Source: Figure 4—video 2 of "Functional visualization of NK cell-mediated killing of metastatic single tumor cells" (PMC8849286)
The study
The authors use bioluminescence imaging and two-photon microscopy in mice, with genetically encoded sensors, to study how natural killer (NK) cells deal with tumor cells that reach the lung. They also image the two cell types together in culture.

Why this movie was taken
It is an in vitro co-culture test of a calcium sensor later used in the lung. Adherent mouse B16F10 melanoma cells (tyrosinase-deficient line, according to the methods) express R-GECO, a red calcium sensor that brightens when calcium rises. NK cells purified from mouse spleen and cultured with IL-2 for 5 days were added just after imaging began; they do not carry R-GECO. Left panel: differential interference contrast (DIC), showing all cells. Right panel: R-GECO in grey, same field. A white arrow points to one NK cell. Epifluorescence microscope, 40x objective. The clock runs from 0h00m to 1h58m, roughly 2 min per distinct image (inferred from the frame count). Scale bar 10 µm.

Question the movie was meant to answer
Do calcium signal and shape change in a tumor cell cultured with NK cells, and if so, when and how?

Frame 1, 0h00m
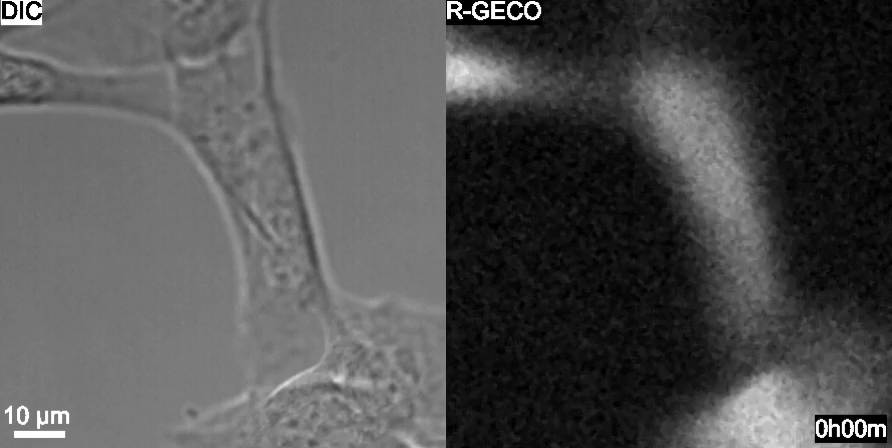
The melanoma cells are resting, attached and well spread before any visible attack. The central cell is stretched into a long, flat strap with smooth edges and a granular interior, held out by adhesion to the dish and touching neighbours at both ends. No NK cell is visible yet, which fits their addition just after imaging began, so this frame serves as the baseline.

A resting cell keeps cytosolic calcium near 100 nM, about ten thousand-fold below the medium, by pumping it out and into the ER. R-GECO fills the central cell diffusely, without a local hot spot, as expected for a cytosolic sensor at rest. The brighter neighbours need not hold more calcium, since sensor expression and cell thickness also set brightness in a single-wavelength sensor; only change within one cell over time will be informative.

IL-2-expanded NK cells are known to grip targets, form a synapse and release perforin and granzymes. Perforin pores let calcium rush in, and granzymes can start apoptosis; death-receptor ligands offer a slower route. The experiment asks whether contact raises tumor-cell calcium, and whether that rise is brief and repaired or is followed by rounding, blebbing or lysis. Spontaneous or mechanically evoked calcium transients are the main alternative to keep in mind.

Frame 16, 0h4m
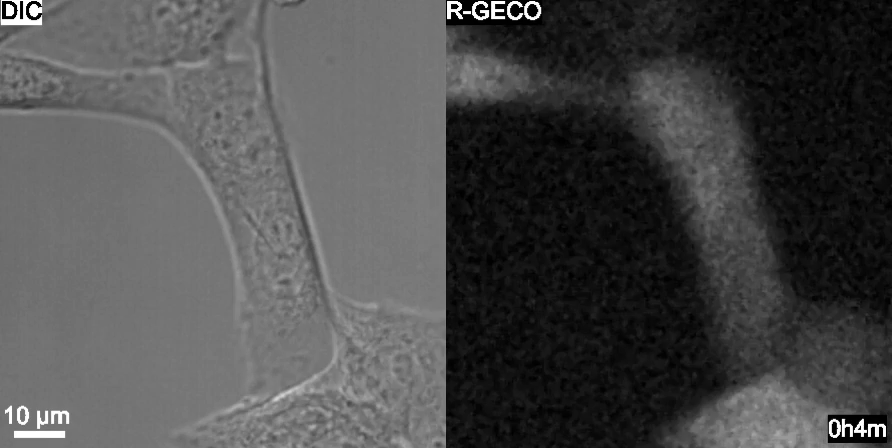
The melanoma cells stay spread and attached, and none shows a calcium rise. R-GECO instead dims step by step in the central cell and its neighbours together, evenly along each cell. An NK hit should raise calcium in the one cell touched, so this shared fall points to a common cause. Calcium may be settling after the disturbance of adding NK cells, since flow and released ATP can trigger calcium release in many cultured cells. Sensor bleaching or the focus shift, evident from the sharper granules in DIC, could equally explain it. The first frame is therefore a less secure resting baseline than I suggested; the dimmer level here is the safer reference.

The central cell keeps its strap shape and smooth edges, with no retraction or blebbing, so its adhesions and cortex appear intact. A small rounded body now sits at the edge of the field, beside the upper end of the strap. It is possibly an arriving NK cell, but too little is visible to identify it or establish contact.

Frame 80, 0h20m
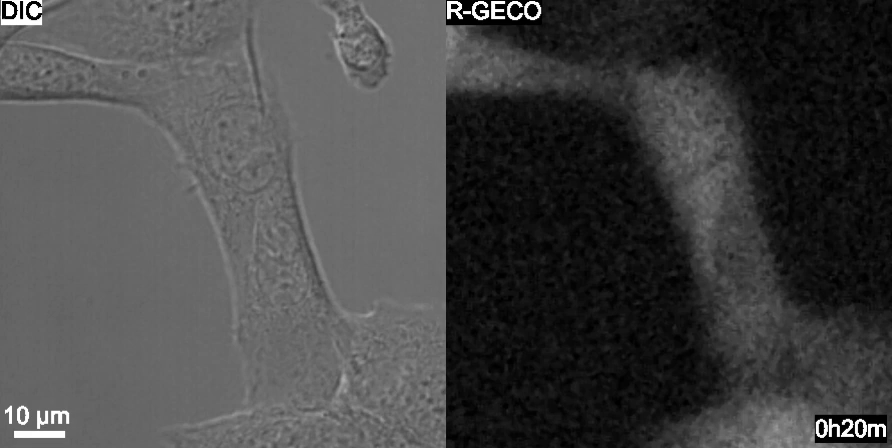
An NK cell has probably arrived and is searching, but it has not engaged a target. A compact cell body, about 10 µm wide and dark in R-GECO, entered beside the upper strap between 16 and 20 min. Its front advanced roughly 3 µm/min while a narrow tail trailed behind, fitting amoeboid crawling with an actin-driven front and a contractile uropod. Clear space still separates it from the strap. The body glimpsed at 4 min soon left view, so it need not be this cell. Blurred round bodies drifting through around 6 and 12 min are probably added cells still settling.

The melanoma cells remain attached, with only small edge movements and no distinct calcium rise, giving a useful pre-contact reference. Sharper focus now reveals two nuclear outlines in the strap, and R-GECO is brighter in its upper part. My "central cell" may therefore be two overlapping cells, or one binucleate cell; any later calcium signal should be assigned to each part separately.

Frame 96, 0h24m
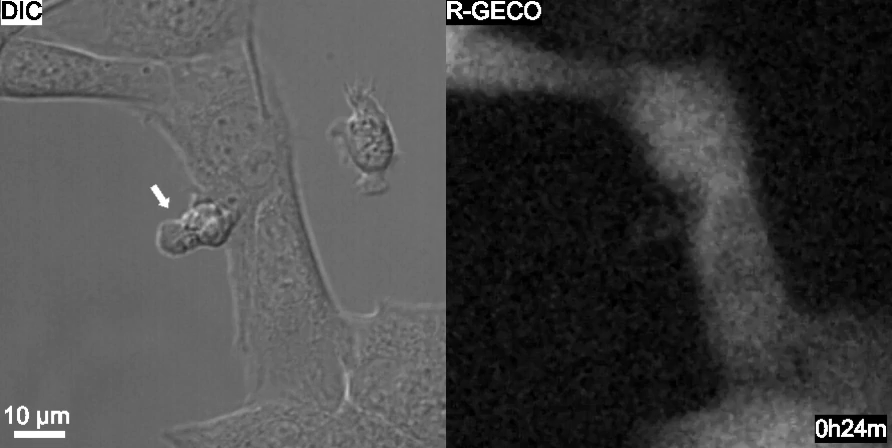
The arrowed NK cell has made the first contact with the strap. It was in open space at 22 min, with a lobed body and extended processes, and by 24 min it had crossed nearly 20 µm to the strap's free edge. Close to 10 µm/min is within the known range for activated lymphocytes, although drift may have helped before it gripped. It has since become more compact, with its main body against the tumor cell and a lobe trailing behind, probably as adhesion receptors such as LFA-1 hold the contact. The frames cannot show whether a lytic synapse has formed.

The contact lies near the boundary between the two nuclear regions, where R-GECO now shows a notch and a clearer step. This favours two adjoining cells, so the target is ambiguous. The upper part may be slightly brighter, but not beyond doubt, and neither part rounds or blebs. The NK cell's faint glow is probably autofluorescence.

The earlier NK cell keeps crawling in open space, its front spread and thin fibres trailing, still without a target.

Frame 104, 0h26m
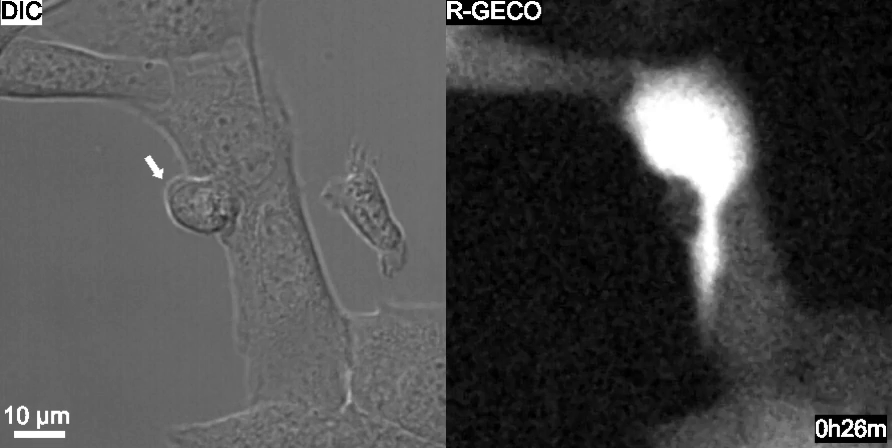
The touched melanoma cell has undergone a large, cell-wide calcium rise, seen in the first image after contact and so beginning no more than about 4 min after the NK cell arrived. R-GECO goes from dim to display saturation throughout the upper cell, so neither the true peak nor any starting point can be read. The lower cell and other neighbours stay dim, which argues against a shared disturbance, diffusing ATP or strong gap-junction spread.

The signal also settles the anatomy: the strap is two cells, and the upper one sends a narrow process down along the lower one. The NK cell sits where body and process meet, so the upper cell is the likely target.

The NK cell has drawn in its trailing lobe and rounded against that site, as lymphocytes often do when they stop to engage. Calcium entry through perforin pores is the leading guess: when cytotoxic T cells attack this same B16F10 line, such rises depend strictly on perforin (PMC8410835). Receptor-driven store release, mechanical stimulation or a coincidental transient remain possible here. The target stays spread, without blebbing, and retains its sensor, so calcium has risen before any visible collapse or gross lysis.

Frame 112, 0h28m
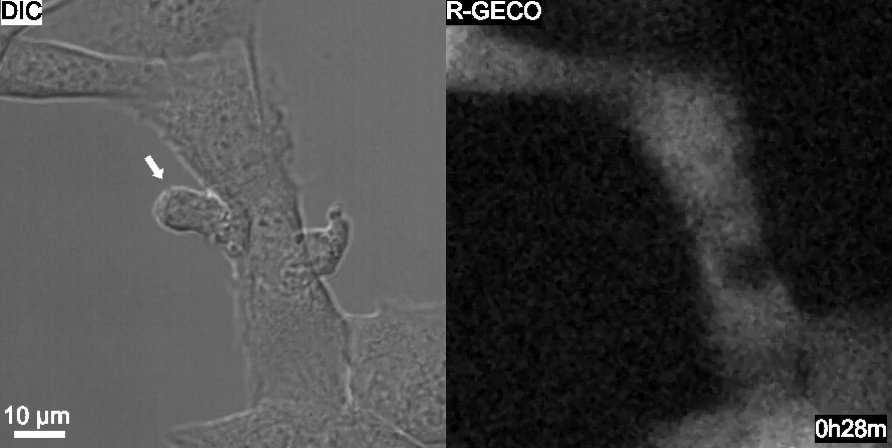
The touched melanoma cell has cleared its calcium rise within one roughly 2-min interval, so this was a transient rather than a sustained overload. R-GECO falls from saturation to its pre-contact level, yet still fills the cell. Gross lysis would probably have left it darker than its surroundings, so the membrane has probably held or resealed while pumps returned calcium to the medium and ER. Perforin-dependent rises in B16F10 cells hit by cytotoxic T cells are also brief, with a median of 30 s (PMC8410835), which fits, but store release would also recover this way. Recovery does not mean survival, since any granzymes delivered could act later.

The target has begun a modest shape change: its free edge above the NK cell draws inward and its opposite edge looks ragged, possibly through calcium-driven actomyosin contraction. The arrowed NK cell stays attached, elongating toward the target with small protrusions at the contact.

The second NK cell has now reached the lower cell's far side and partly overlaps it, matching a dark R-GECO patch where it probably displaces or covers tumor cytoplasm. No calcium surge follows there yet, so contact alone does not immediately suffice.

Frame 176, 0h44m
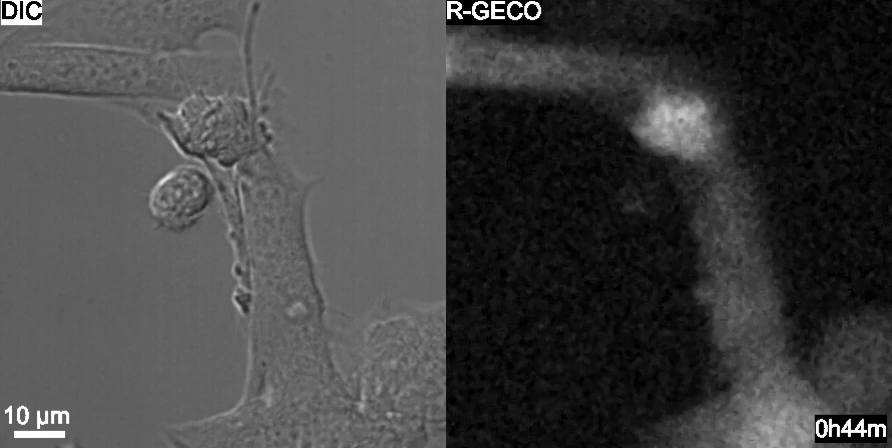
The touched melanoma cell has collapsed, showing that its calcium recovery did not restore its shape. Its spread body pulls in toward its upper attachment between 28 and 32 min, within about 6 min of the surge, then compacts only slightly into a rough, knobbly mass. Fine fibres and beaded remnants of its process stay along the lower cell. Actomyosin contraction with loss of adhesion probably drives this, and granzyme-triggered apoptosis is a plausible cause, though no caspase activity is measured. R-GECO brightens as the cell shrinks and then plateaus; thicker cytoplasm could explain this without a second calcium rise. Sensor retention argues against gross lysis.

The arrowed NK cell stays on the shrinking target through 40 min, then rounds up and separates by 44 min. In other cytotoxic lymphocytes, target death promotes such release.

The second NK cell crawls along the lower cell, its R-GECO shadow moving with it, until it is no longer visible. The lower cell stays spread without a surge, so it was probably only traversed.

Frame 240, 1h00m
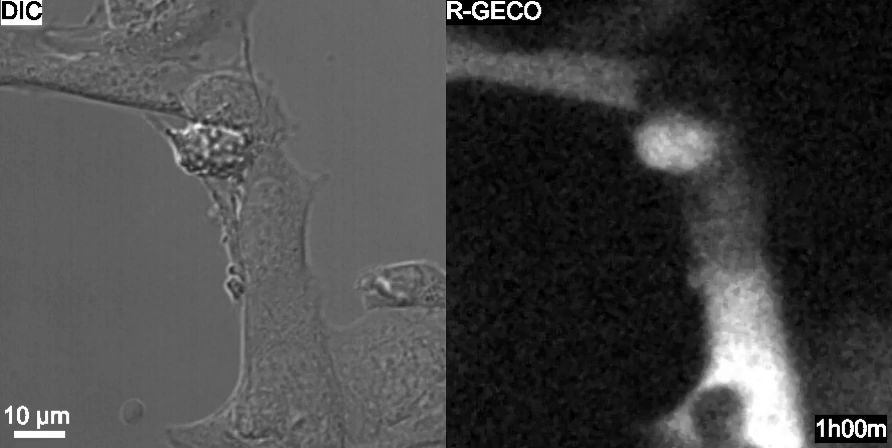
Brief calcium surges now appear in two more melanoma cells, each beside an NK-sized body. The arrowed NK cell, rounded and detached through 48 min, stretches back onto the collapsed first target at 50 min without provoking a new surge. By 52 min a lobed body, probably the same cell, emerges on that target's far side. From 54 min a dark gap cuts into R-GECO at the adjacent end of the upper neighbour, and a round cell is clear there at 56 min, when this neighbour surges. The rise is nearly twofold, smaller than the first target's, and is already over by 58 min. The neighbour stays spread, though its edge near the contact is beginning to slope inward.

At 1h00m the lowest part of the strap surges to saturation around a roughly 10 µm dark patch, probably an NK cell above or below it. A dark notch was already there at 58 min, before the rise, so contact probably came first. The surge stops sharply midway but continues into the strap's foot, so my "lower cell" is probably two cells, the lowest perhaps being the bright foot neighbour, whose signal has crept upward since the first target withdrew. A calcium wave caught partway is less likely. Staggered onsets fit local hits better than a shared disturbance.

The first target turns more knobbly and refractile from 52 min but keeps its sensor, consistent with apoptosis rather than lysis.

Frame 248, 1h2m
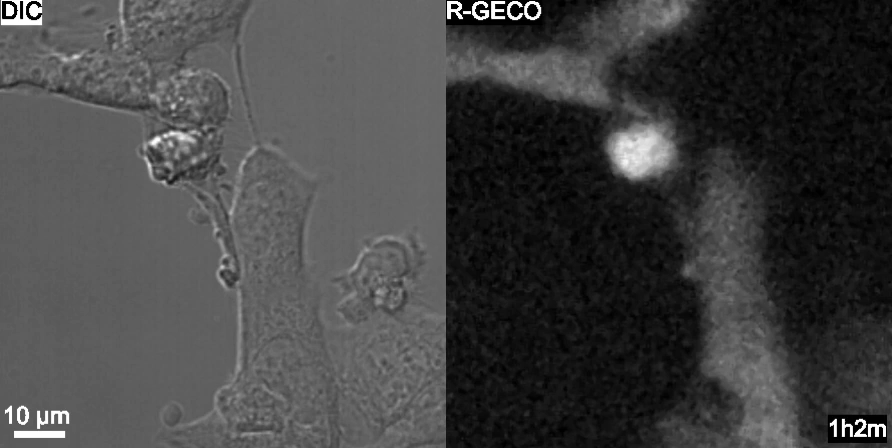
A third calcium surge of this round appears, in the melanoma cell lying just above the upper neighbour. Its R-GECO rises more than twofold at 1h2m. The round NK-sized body at the upper neighbour's end lies close beneath it, though contact cannot be confirmed.

The lowest part of the strap has cleared most of its own surge within about 2 min, as the first target did. R-GECO falls from saturation to near the level of the region above but still fills the cytoplasm, so pumping and membrane resealing, if perforin was the cause, have probably outpaced entry. A lobed NK-sized body remains at the R-GECO notch, and the cell is still spread. The sharp step has faded to a shallow gradient, so my two-cell reading rests on one frame; a wave that passed unseen between frames remains possible.

The upper neighbour, about 6 min after its surge, is beginning to retract. Its end draws back several micrometres, and the round body there and the first target move with it, exposing the strap's upper tip and leaving fine fibres across the gap. This echoes the first target's surge, recovery, then contraction. That first target is also smaller and brighter; its summed signal is unchanged, so compaction explains the brightening without a further calcium rise.

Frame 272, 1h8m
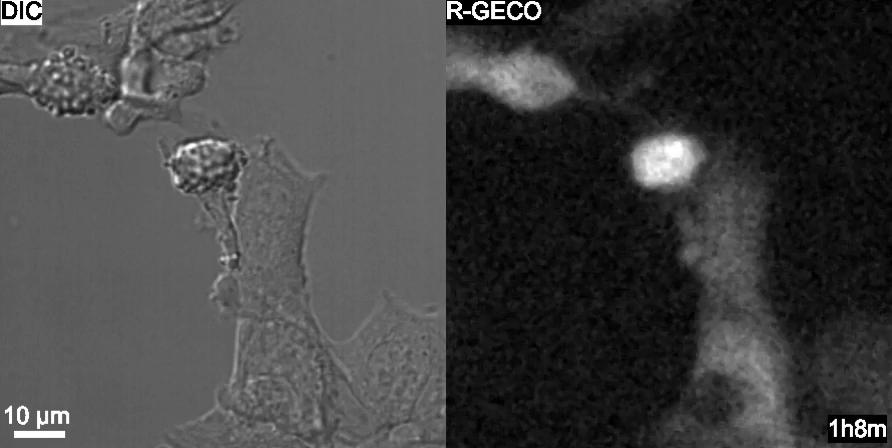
The upper neighbour has collapsed like the first target, now with clear blebbing. Knobs cover its end by 1h4m, about 8 min after its surge, and by 1h8m it has drawn into a compact, blebbed mass. Blebs form where actomyosin pressure lifts membrane off the cortex, probably driven here by granzyme-triggered caspases and ROCK1, as known in apoptosis. Its modest R-GECO rise fits thickening cytoplasm, and sensor retention again argues against gross lysis. One or more NK-sized bodies stay against it, changing shape.

The cell above it stays bright through 1h4m, then clears its surge by 1h8m without blebs yet, a slower recovery than in the other cells.

The first target, freed from the upper neighbour, stays bright, compact and knobbly at the strap's tip.

The lobed body beside the strap, probably another NK cell, reaches its edge by 1h4m, flattens into a thin ridge by 1h6m, then is lost, perhaps crawling over or under the tumor cells. No new surge follows in the strap.

The strap's lowest part remains spread around its dark NK-sized patch about 8 min after surging, so collapse does not follow every surge on the same schedule. A transverse border reappears there, reviving the two-cell reading, though the crossing NK cell could also produce it.

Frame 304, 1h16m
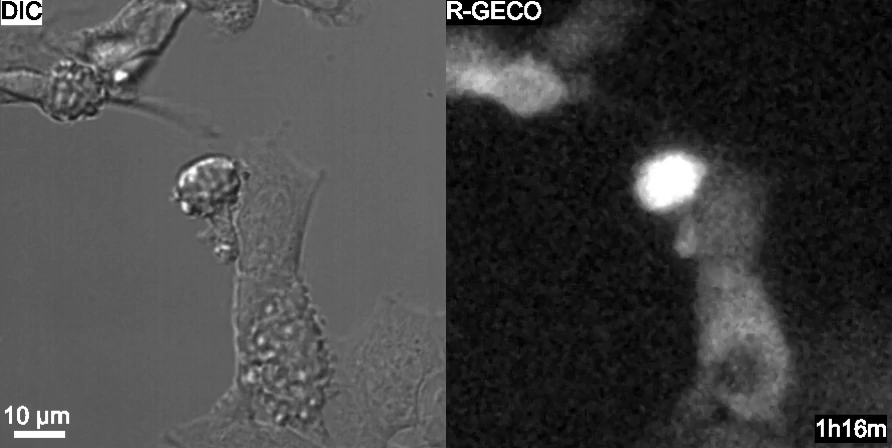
The strap's lowest cell is now dying like the other two, but later after its surge. Its surface roughens by 1h10m, and by 1h12m blebs line its outer edge, about 12 min after its surge; by 1h16m they cover most of it. That edge rounds in from the neighbour while the opposite edge still holds, so cortical contraction has outpaced loss of adhesion. Blebbing stops at a sharp R-GECO step, and the middle cell stays smooth, which strongly supports two cells. The delay fits caspase activation after granzyme delivery, though neither is measured. A round, NK-sized body at its edge at 1h10m becomes indistinct among the blebs, yet the dark patch persists, so it may still lie above or below the cell.

The first target's R-GECO climbs gradually to saturation with little further shrinkage, so compaction alone no longer suffices. Calcium is probably rising again as late-stage pumping or membrane integrity fails. It becomes smoother and rounder and draws in its beaded process, but its retained sensor still argues against gross lysis.

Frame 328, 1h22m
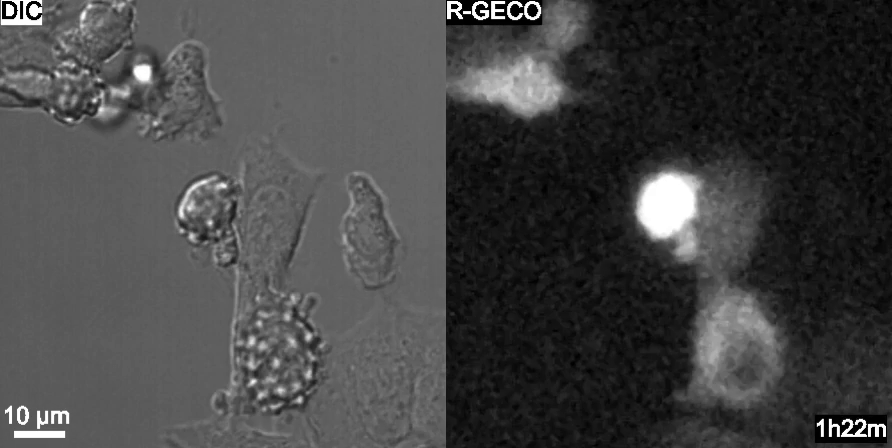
The strap's lowest cell is finishing its collapse while new hunters patrol and the untouched middle cell is spared. About 22 min after its surge, it has pulled in from the middle cell and become a compact body studded with sharper blebs. Its R-GECO is now separated by a dim neck, and no second surge appears, so contraction and detachment are proceeding without renewed calcium overload.

A smooth round body, probably an NK cell, shows at this cell's edge at 1h18m, coinciding with a notch in R-GECO, then is lost. The dark patch persists and stays within the shrinking cell, so a sensor-poor nucleus becomes an alternative to my overlapping-NK reading.

The first target rounds further and stays saturated, making its late calcium rise sustained, unlike its first transient. The upper neighbour remains blebbed without such a rise.

One NK cell crawls past at roughly 7 µm/min without touching the strap; another R-GECO-negative, probably NK, cell emerges from beside the upper neighbour with a broad, ruffled front.

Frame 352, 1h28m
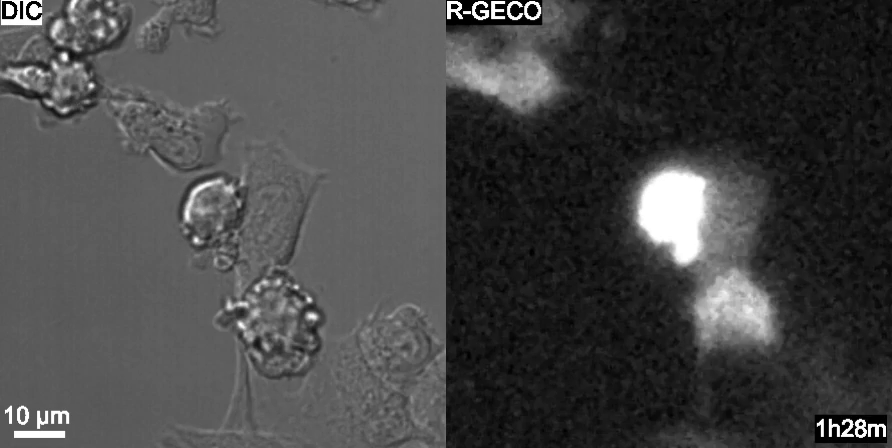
The lowest cell now loses its hold on the dish. By 1h26m it has pulled up toward the middle cell, leaving taut fibres to its old footing, and by 1h28m its blebs are broader. Contraction has probably overcome the remaining adhesions. Its R-GECO brightens only as its area shrinks, as thickening would explain. The dark patch has moved to the lower margin, where the DIC body extends about 5 µm past the sensor signal. That favours an overlapping NK cell over a nucleus, though sensor-poor blebs remain possible.

The cell above the upper neighbour, which surged at 1h2m, blebs by 1h24m. It repeats surge, recovery and collapse, with a delay of about 20 min.

The first target's late calcium rise spreads into its attached process remnant, which goes from dim to saturated over 6 min. The gradual rise suggests progressive failure of calcium control, still with sensor retained.

A broad, probably NK, cell leaves the upper neighbour and reaches the strap's tip, yet the middle cell neither surges nor retracts. Another, probably the patrolling one, reaches the flat neighbour by 1h24m and lies on it by 1h28m, as that cell begins to look coarser. R-GECO flares at 1h26m in a separate, smooth-edged cell at the field's edge and is gone by 1h28m. That is possibly another hit, but the flat neighbour under the NK cell shows no such surge.

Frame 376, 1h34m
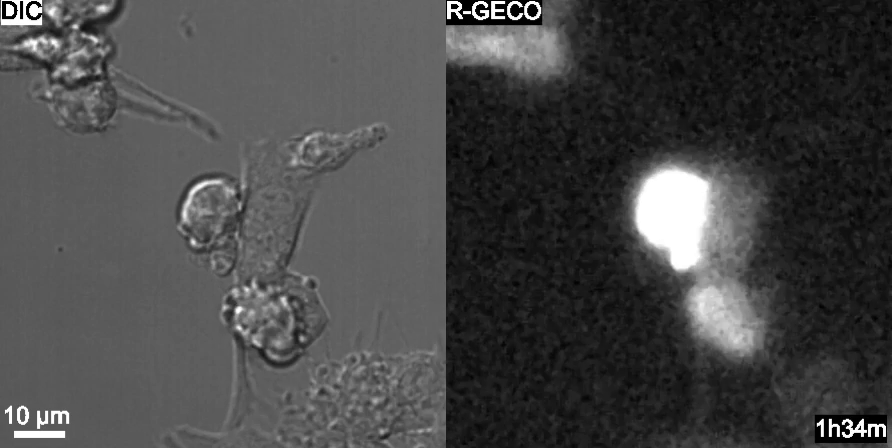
The lowest cell takes a second calcium surge while already blebbing, probably a second hit on a dying target. R-GECO saturates at 1h30m as a smooth, sensor-negative body bulges from its lower margin, then largely recovers by 1h32m, so this cell can still clear calcium. The dark notch fills as that body emerges, which strongly favours the overlapping NK cell over a nucleus. By 1h34m a thin sheet, probably the same NK cell, spreads along the target, now smaller and less blebbed. Late membrane failure could also cause the surge, but its rapid reversal contrasts with the first target, which stays saturated, smoother and slightly swollen, perhaps nearing secondary necrosis.

The flat neighbour beneath the round NK cell coarsens and blebs widely by 1h34m. It brightens only modestly, in a patch beside that NK cell at 1h30m to 1h32m, as it contracts. This could be a weak calcium rise or thicker cytoplasm. The flare at 1h26m was in a different cell, so a surge before this collapse was not seen; one shorter than 2 min could have been missed.

The NK cell at the strap's tip retreats and rounds up under the upper neighbour. A long strand pointing back to the strap faintly carries R-GECO by 1h34m, so it is at least partly the neighbour's own stretched process. The elongated NK cell crawls in and touches the middle cell by 1h34m, without a surge yet.

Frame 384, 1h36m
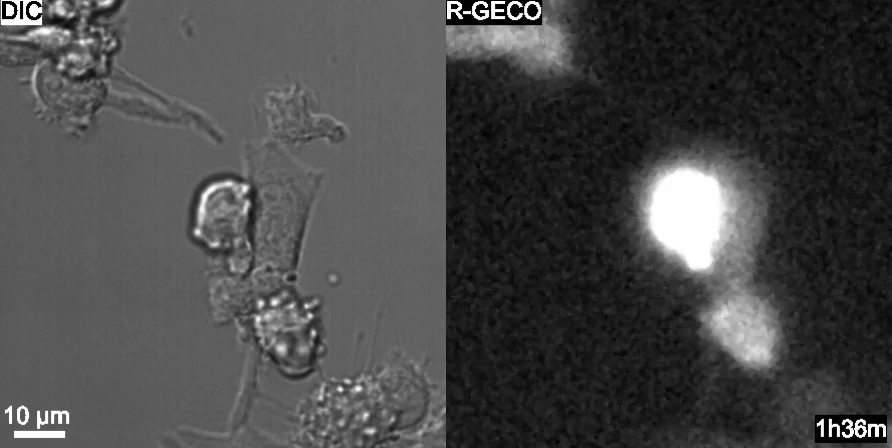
The NK cells keep moving between targets, and no new calcium surge follows. The elongated NK cell has crawled past its contact with the middle cell, its ruffled front now beyond the strap's tip and a short tail behind. The middle cell stays spread and dim in R-GECO, so this brief contact probably did not trigger a lytic hit. The sheet on the lowest cell's outer flank has gone, and a flat, granular, R-GECO-negative body now spans its border with the middle cell and reaches the first target's remnant. This is probably the same NK cell crossing over, though a second one is possible.

The lowest cell shows sharper blebs but no return of its surge, so it can still hold calcium down. The first target remains saturated.

The flat neighbour is now collapsing. Its blebbed sheet draws inward, leaving fine fibres, with a smoother rounded body alongside, probably the NK cell that settled on it about 8 min earlier. This repeats the contact, blebbing and contraction seen in the other cells, but no clear surge was caught here first.

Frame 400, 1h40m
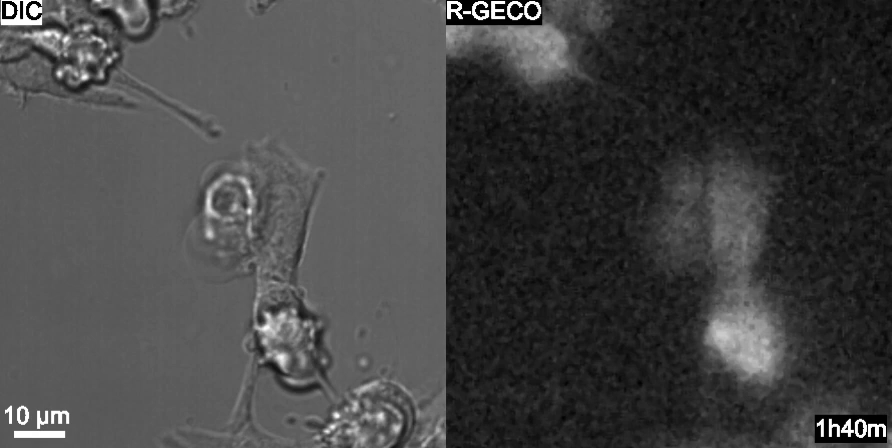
The first target has now lysed, about 70 min after its calcium surge, ending the apoptotic collapse in probable secondary necrosis. Its R-GECO stays saturated through 1h38m, then falls below the middle cell's level by 1h40m, and the process remnant disappears with it. In DIC, its refractile body fades to a low-contrast core inside a thin, swollen membrane. Calcium recovery alone would not produce this ghost, so the plasma membrane has probably ruptured and let the cytosolic sensor escape. The preceding sustained calcium rise and slight swelling fit failing pumps and volume control.

The lowest cell remains blebbed but keeps its sensor, so its membrane is still intact enough to hold protein. The middle cell stays spread without a surge; it now stands out in R-GECO partly because the lysed cell's glare is gone.

The probable NK cell at their border rounds up by 1h38m, then leaves or slips among the tumor cells. The elongated NK cell crawls away, which supports my reading of a non-lytic contact.

